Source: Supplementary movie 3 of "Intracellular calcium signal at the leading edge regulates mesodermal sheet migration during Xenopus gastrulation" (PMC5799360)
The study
The authors image calcium in the leading edge mesoderm (LEM), the front part of the mesodermal sheet in Xenopus laevis gastrulae, and use drugs to test what calcium signals do in it.

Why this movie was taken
It is part of the basic description, in an explant that can be filmed for longer than opened embryos. A dorsal marginal zone (DMZ) explant including the LEM was cut at about stage 11–11.5, placed on fibronectin-coated glass and left at least 1 h before filming; no drug is mentioned for this movie. Left: membrane-targeted RFP (grey), showing cell outlines. Right: YFP/CFP ratio of the FRET calcium sensor YC-Nano3GS in pseudocolour (purple low, yellow-white high); speckles outside the tissue are background noise. The dark area above the tissue is open space. Spinning-disk confocal, 10x objective, 20 °C. The printed clock runs from 0' to 88' (taken as minutes), about 4 min per frame over 23 frames. No scale bar is visible.

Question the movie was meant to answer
Does calcium change in cells of the explant over time, and if so where, when and in which cells?

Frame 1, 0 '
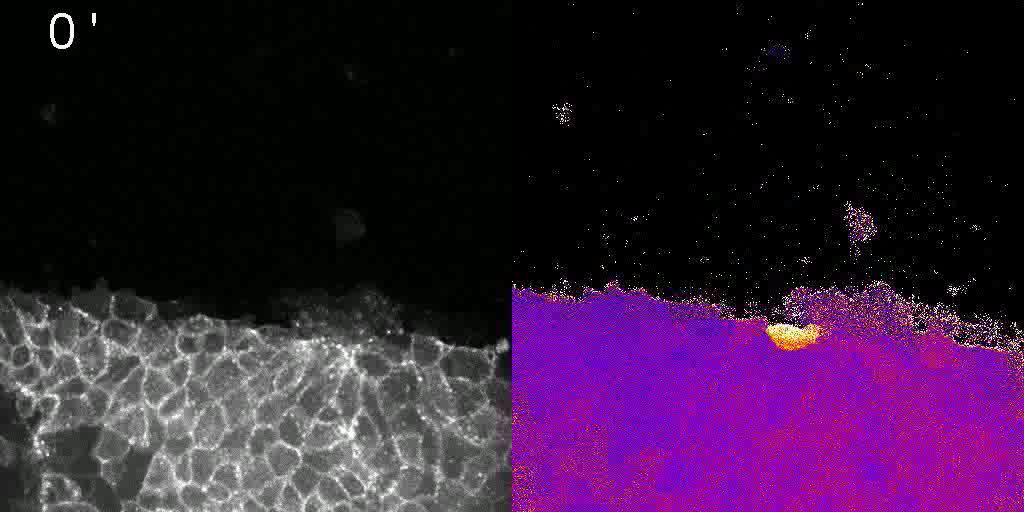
This explant carries the leading edge mesoderm, the front of the sheet that, in the gastrula, crawls as a cohesive group over the fibronectin-lined blastocoel roof. From other work, its cells pull on fibronectin through integrins while cadherin junctions hold them together; the coated glass stands in for the roof. Cells normally keep cytosolic calcium very low by pumping it out or into the endoplasmic reticulum, so opening channels in either membrane can raise it quickly. YC-Nano3GS reports such a rise because calcium binding brings its CFP and YFP closer, raising the ratio. The movie asks whether, where and when cells do this without a drug.

At 0' the sheet is mostly at rest. The membrane marker outlines closely packed, polygonal cells, some elongated behind the middle of the margin, and nearly all have a low ratio. One patch, about the size of a cell, is strongly raised right at the margin facing open space, while its neighbours stay low, so the calcium rise seems confined to one cell. One frame cannot tell a brief transient from lasting overload in a damaged cell; later frames should. The slightly higher ratio across one side is too shallow to read as signalling, and the faint, noisy fringe beyond the margin is probably thin or out-of-focus cells.

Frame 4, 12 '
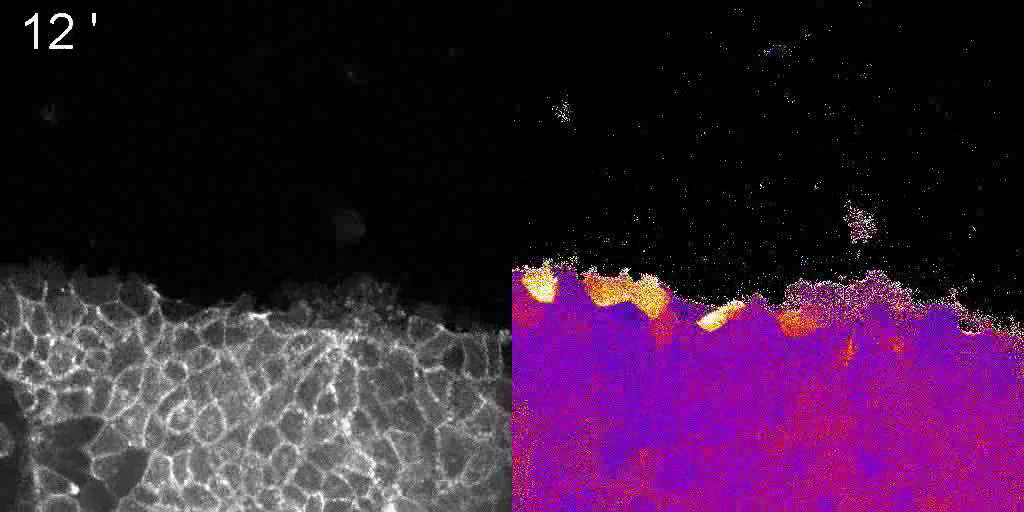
Cells along the leading margin are now raising calcium in separate, short-lived episodes. At 4' several margin cells are high, and by 8' all but one are back to baseline while a different group near the margin is raised. At 12' yet another set has risen, mostly along one stretch of the front. Most rises therefore last less than about 8 minutes, so these cells can still clear calcium, which argues against general damage. The first active site stays high through 8' and is fading at 12'. That weakens the overload idea, but 4-minute sampling cannot separate one long rise from repeated ones.

Activity stays within the first row or two, and deeper cells remain low. Neighbours sometimes rise together, perhaps through gap junctions or a shared local stimulus, but no ordered wave crosses the sheet. Channel opening in the plasma membrane or endoplasmic reticulum could produce these rises; the movie cannot say which. Almost the whole margin has also crept into open space, by nearly a cell width on one side and about half a cell or less elsewhere, without showing that calcium drives it.

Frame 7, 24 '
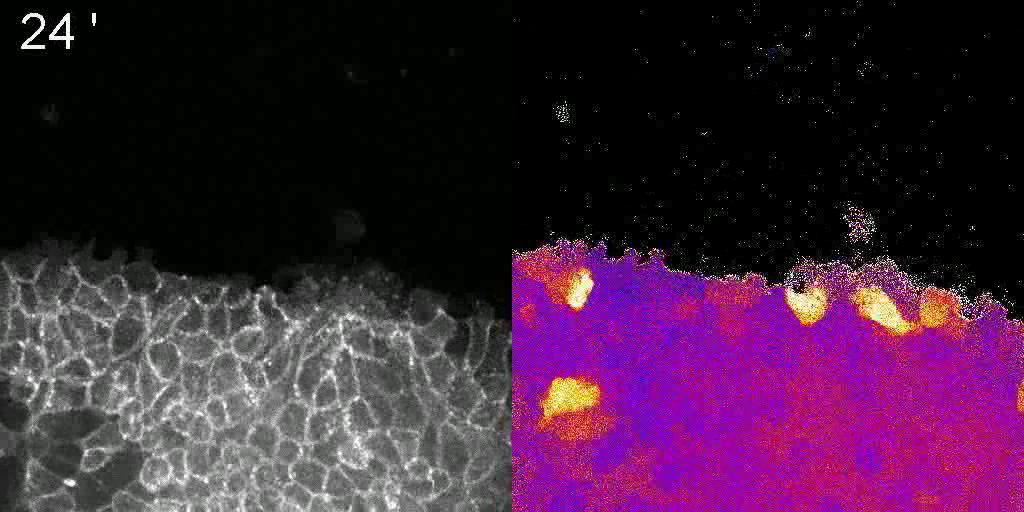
Margin cells keep firing calcium transients, with different cells active almost every frame. Near the middle of the front, one cell is high at 12', its neighbour joins by 16', both are fading at 20', and both are close to baseline by 24'. Such staggered neighbours could share a messenger such as IP3 through gap junctions, or respond to the same local pull; the activity goes no further, so this is not a sheet-wide wave. On the other side of the middle, one margin cell is very high at 20' and a new group is high at 24'.

Some rises outlast the 8 minutes given earlier: one margin cell is still high at 20'. Activity is also not strictly confined to the first rows. At 16' two deep sites, six or seven cells back, rise faintly and are gone by 20'. At 24' a site about five cells back rises strongly, beside the weakly membrane-labelled patch, with a weaker rise in that patch. It might reflect local strain there, but that is a guess. Most deep cells stay low.

The front has crept further forward, including along stretches that were quiet at the sampled times, so advance does not obviously track individual transients.

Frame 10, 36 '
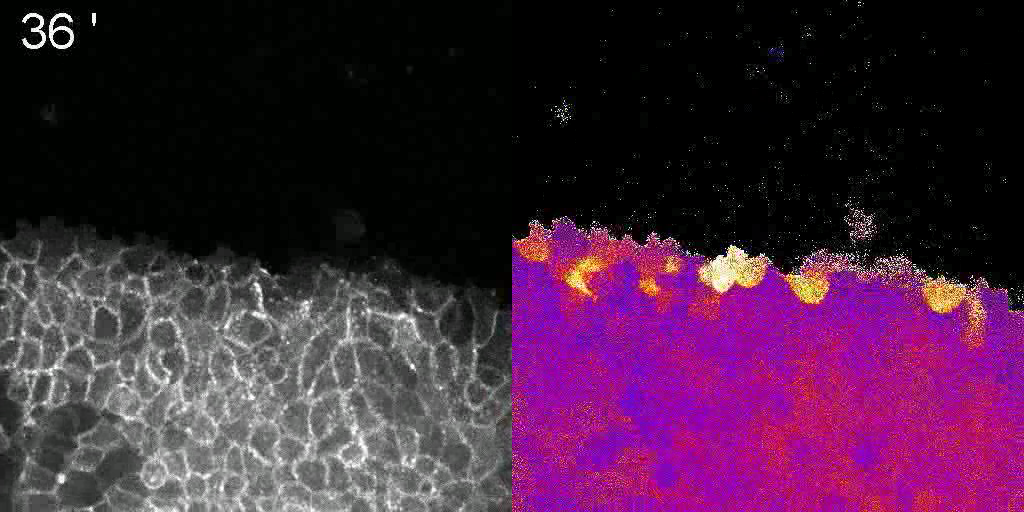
Calcium activity at the front has changed from scattered single cells to a cluster. Along one side of the margin a few cells are raised at 28', some only partly, and by 32' a nearly continuous group of neighbours is high. Most of that group has fallen by 36', when cells next to it, toward the middle, are brightest. One of these was already high at 32', so the shift is partly overlap and not simple spread. Shared IP3 through gap junctions or a common local pull could recruit neighbours like this; 4-minute sampling cannot tell a short-range wave from near-simultaneous firing. The deeper cells stay low, so coupling alone does not spread it through the sheet; margin cells may be more excitable or receive more of the stimulus.

Two other margin sites are high in every frame from 24' to 36', through either long rises or repeated ones. The deep site has nearly returned to baseline by 28', so it too was transient.

The front advances along the clustered stretch, but it was already advancing before the peak, so the link remains a correlation.

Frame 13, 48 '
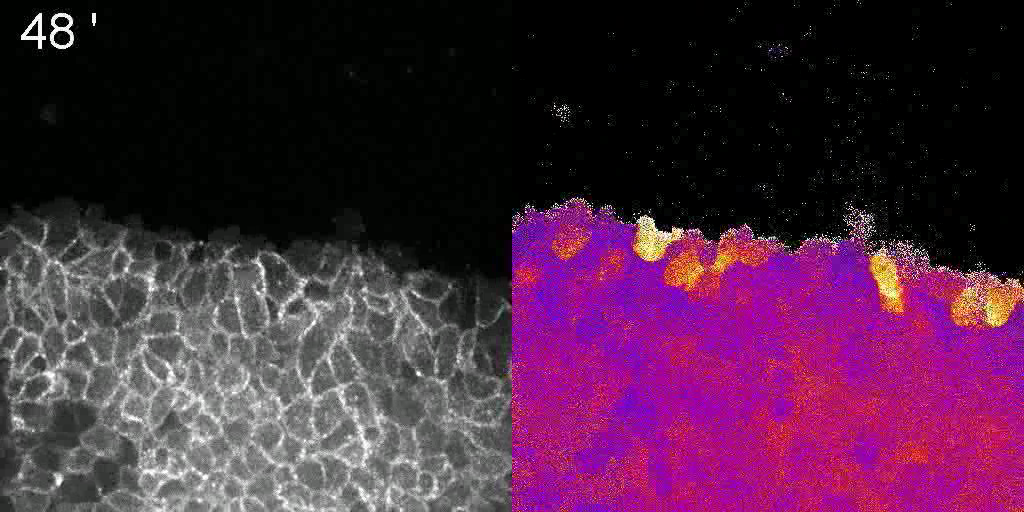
The margin keeps generating calcium transients, and their order argues against a wave with a fixed direction. The cluster near the middle is still high at 40'. By 44' cells on its outer side, away from the middle, have risen strongly while the cluster is dimming; one of them remains high at 48'. This reverses the earlier sequence and returns activity to a stretch that fired around 32', so that stretch can be reactivated within about 12 to 16 minutes, though individual cells cannot be matched with certainty. Near the opposite end of the front, a cell at 44' gives the strongest rise so far, with its neighbour partly raised; this stretch also fired at 32', and the pair is still high but falling at 48'.

The two persistent sites also recover: one fades by 40', and the other fills a wedge-shaped group or cell at 44' but is near baseline by 48'. Sustained rises therefore remain reversible, weakening the damage explanation further. Margin cells probably pass through repeated release or entry, clearance and recovery.

Deeper cells stay mostly low, yet their outlines move forward with the margin. The sheet thus advances cohesively, and most followers do so without a detectable rise of their own.

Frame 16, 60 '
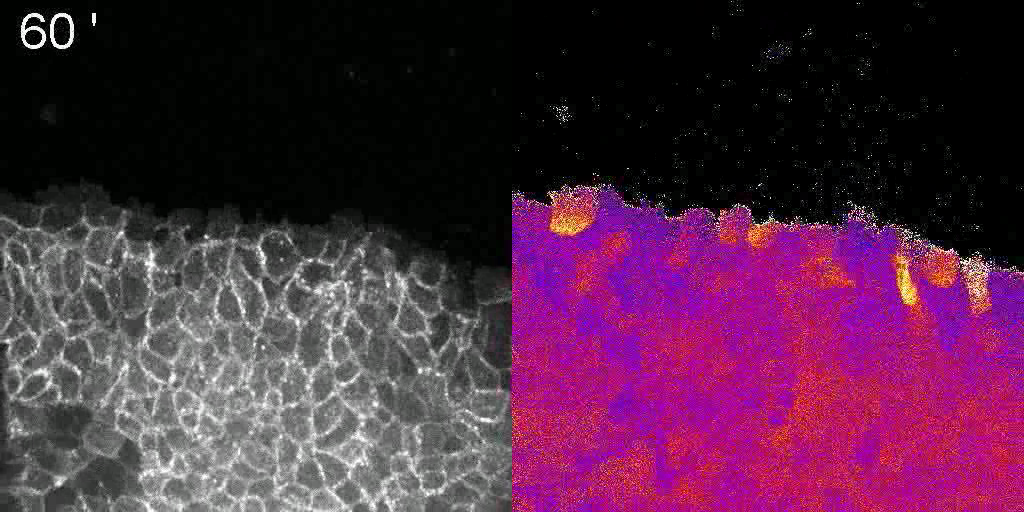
Margin cells can clear even very high calcium within minutes, and calcium activity has moved one cell outward along the front. The outer-side cell that was high at 48' is dimming at 52', while the next cell outward and an elongated part or neighbour reaching back from it are now very high. Together with 36–48' this makes a slow outward sequence, which might be a relay between neighbours or separate firing that happens to line up. By 56' that area is near baseline. Channels must have closed while pumps removed calcium, probably into the endoplasmic reticulum and out of the cell. Most of the middle cluster also falls by 56', leaving the margin unusually quiet. By 60' separate cells are active again, so the lull is not exhaustion of the margin; chance overlap of independent recoveries could explain it.

On the other side of the middle, narrow cells stay active as a neighbourhood: one is high at 48', adjacent sites at 52', one remains at 56', and a slightly different one is high at 60'. Local coupling or shared traction could do this. Calcium stays low in most deeper cells while the front advances by less than a cell length, again without an obvious link to individual transients.

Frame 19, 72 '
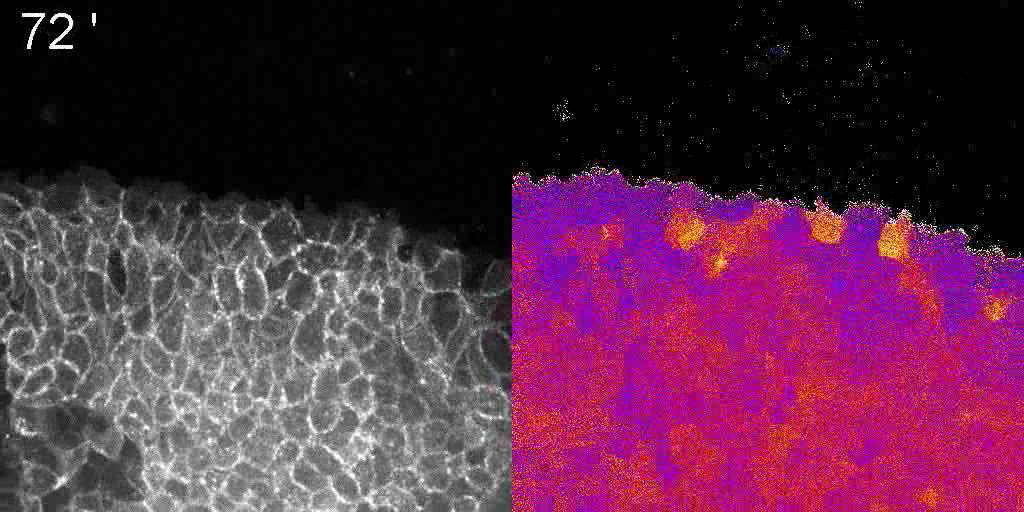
Calcium transients now spread briefly among small sets of neighbours just behind the edge, then subside. At 64' a site toward the middle, about one row back, rises strongly. By 68' cells on both sides of it are raised, and by 72' one flank has recovered while the original site and the other flank are dimming. Farther along the front, a margin cell is high first, the cell behind it joins at 64' and peaks around 68', and only that rear site remains raised at 72'. Such outward and rearward recruitment would fit IP3 passing through gap junctions or a shared pull, but it reaches only about one cell.

Cells at the extreme edge beside the first cluster stay lower, so facing open space is probably not required for firing. Elsewhere, one margin cell recovers by 68' and two others fire at 72'.

The front advances by up to about a cell width, including where calcium is quiet. A dark slit appears several rows back by 68', possibly a gap or weakly labelled cell, without a clear calcium rise.

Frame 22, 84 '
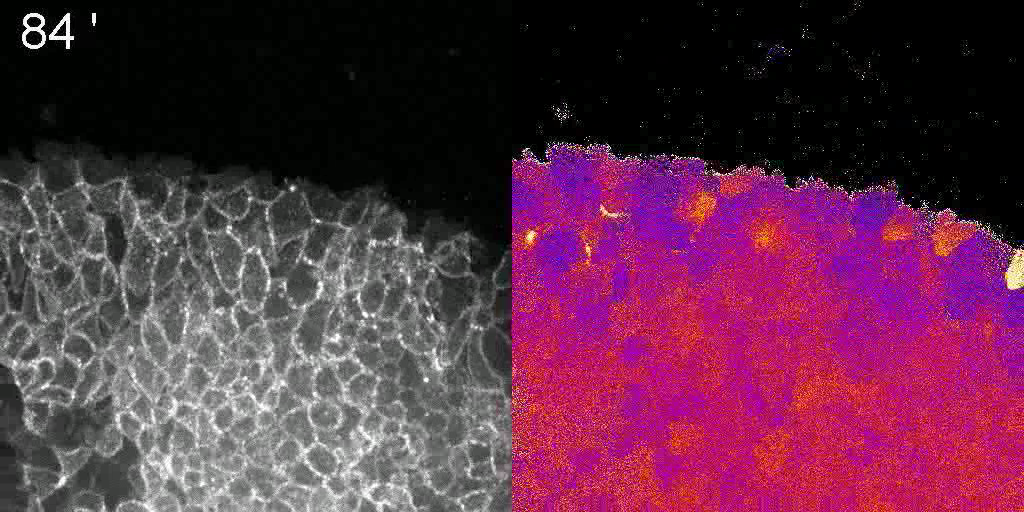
A margin cell now reaches one of the strongest rises so far, just as the front locally deforms. By 76' it is very high along its length from edge to rear, and a notch about half a cell deep opens in the margin beside it, between it and a low-calcium neighbour. The raised cell's own front keeps advancing, so it does not itself pull back. By 80' it is near baseline and the notch has almost closed, while two cells farther toward the middle are strongly raised, with about one low cell in between; by 84' only a weaker remnant persists. Calcium could drive local actomyosin contraction that narrows the cell, or stretch at the notch could open channels. One coincidence cannot decide, but this is the clearest hint so far of a link to edge behaviour. The skipped cell argues against simple contact-to-contact spread, unless it fired unseen between frames.

The other side fires at 76', is mostly quiet at 80', and by 84' is active again, most strongly in a cell at its far end. On the side of the persistent slit, a site a few rows back is raised at 76' and a different one, nearer the margin, at 80'; small slivers at 84' may be narrow cell parts or ratio artefacts. Deep cells stay low as the whole front advances by about a cell width.

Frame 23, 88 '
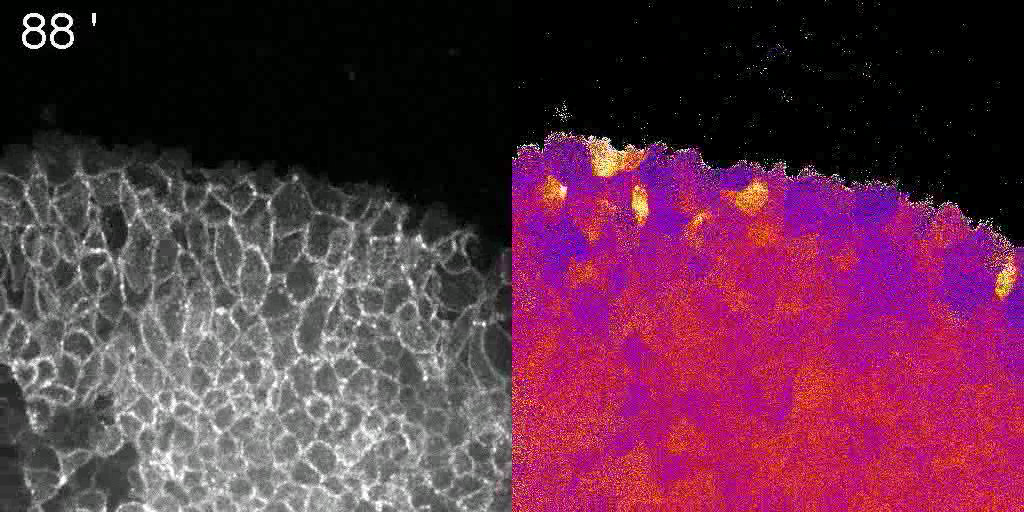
Calcium activity shifts along the front again as the movie ends. On the side near the persistent slit, which was quiet at the extreme edge at 84', a margin cell is now very high with its neighbour partly raised. A narrow cell beside the slit and another about one row back have also risen. The slivers seen there have gone, so they were not fixed artefacts, though whether they were early signals in narrow cells is unclear. Toward the middle, a site a few rows back dims while a cell ahead of it brightens, so recruitment can also run forward. On the other side, two sites return to near baseline; at the far end the cell that was high at 84' has probably recovered too, while a site just inward of it is now raised.

The front advances slightly, in quiet stretches too. Over 88 minutes, undrugged cells showed repeated, reversible transients, concentrated at and just behind the margin, with brief local clustering. These probably reflect channel opening followed by pumping, but neither their trigger nor any causal role in migration is established here.

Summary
The leading edge mesoderm moves as a cohesive sheet. In other work, leader cells pull on fibronectin through integrins, and the traction, balanced at cell–cell contacts, draws attached followers along (PMC11360141). Here the front advances by roughly 3.5 to 5.5 cell widths in 88 minutes, and deeper cells follow. Meanwhile, cells at or just behind the margin repeatedly raise cytosolic calcium and clear it. One margin site is high at 0'; by 12' several others have fired, many for less than about 8 minutes. Some sites stay high longer (24–36') but then recover, so sustained damage is unlikely there. Neighbours fire in clusters at 32–44', activity shifts outward cell by cell until 52', the margin is unusually quiet at 56', and separate cells are active again by 60'. Neighbours are briefly recruited at 64–72', a very strong rise accompanies a notch in the margin at 76', and transients continue at 88'. Channel opening followed by pumping probably produces each transient, but the movie shows neither the calcium source nor the trigger. Stretches with low sampled calcium advance as fast as active ones, about a fifth of a cell width per frame.

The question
Yes: calcium changes repeatedly in individual cells and small groups, without a drug. The paper's BAPTA-AM explant, filmed for the same time, shows no comparable transients, which supports reading them as calcium. The movie answers where and roughly when clearly, but exact timing and cell identity only partly. About 95% of the strongly raised area lies within two cell diameters of the edge, with different sites active at 0', 24', 48', 72' and 88'. Deep rises are rare: faint ones at 16' and a strong one at 24', nearly back to baseline by 28'. There is no regular rhythm or sheet-wide wave. In the paper's 30-second movie of leader cells in an opened embryo, one rise starts at the free edge, fills the cell in about a minute and largely fades within three. Sampling every 4 minutes can therefore miss whole events and merge repeated ones, and moving cells cannot always be matched. This is one explant, and the movie cannot show whether calcium drives migration.

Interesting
First, by 72–88' deeper tissue has a higher background ratio than at 0', while many inactive front cells remain lower. Confidence in the pattern is high, but low in a calcium cause. The BAPTA-AM explant also has a lower front and a slowly rising deep ratio, though the deep rise is smaller, so the pattern does not need transients; bleaching, focus or tissue thickness could contribute. A calcium-insensitive sensor and end-point calibration would test this.

Second, neighbours fire in short sequences whose direction varies (32–52', 64–72'), suggesting local coupling or shared pulling rather than a fixed pacemaker. Confidence is moderate for clustering and low for mechanism. In the paper's IP3-uncaging movie, cells several rows back respond strongly, while cells outside the sharply bounded responding area stay low. Deep cells can thus respond to IP3, so their quiet may reflect less stimulus, and IP3 or calcium did not visibly travel far. Imaging every few seconds with gap-junction block could test coupling here.

Third, a strong calcium rise coincides with a margin notch at 76', and both have largely reversed by 80'. A smaller cleft at 56' borders the cell that was very high at 52'. Calcium might trigger contraction, or stretch might admit calcium. Confidence in a link is low, from so few events. Fast imaging with a myosin reporter, local calcium uncaging and controlled stretch would test the order.

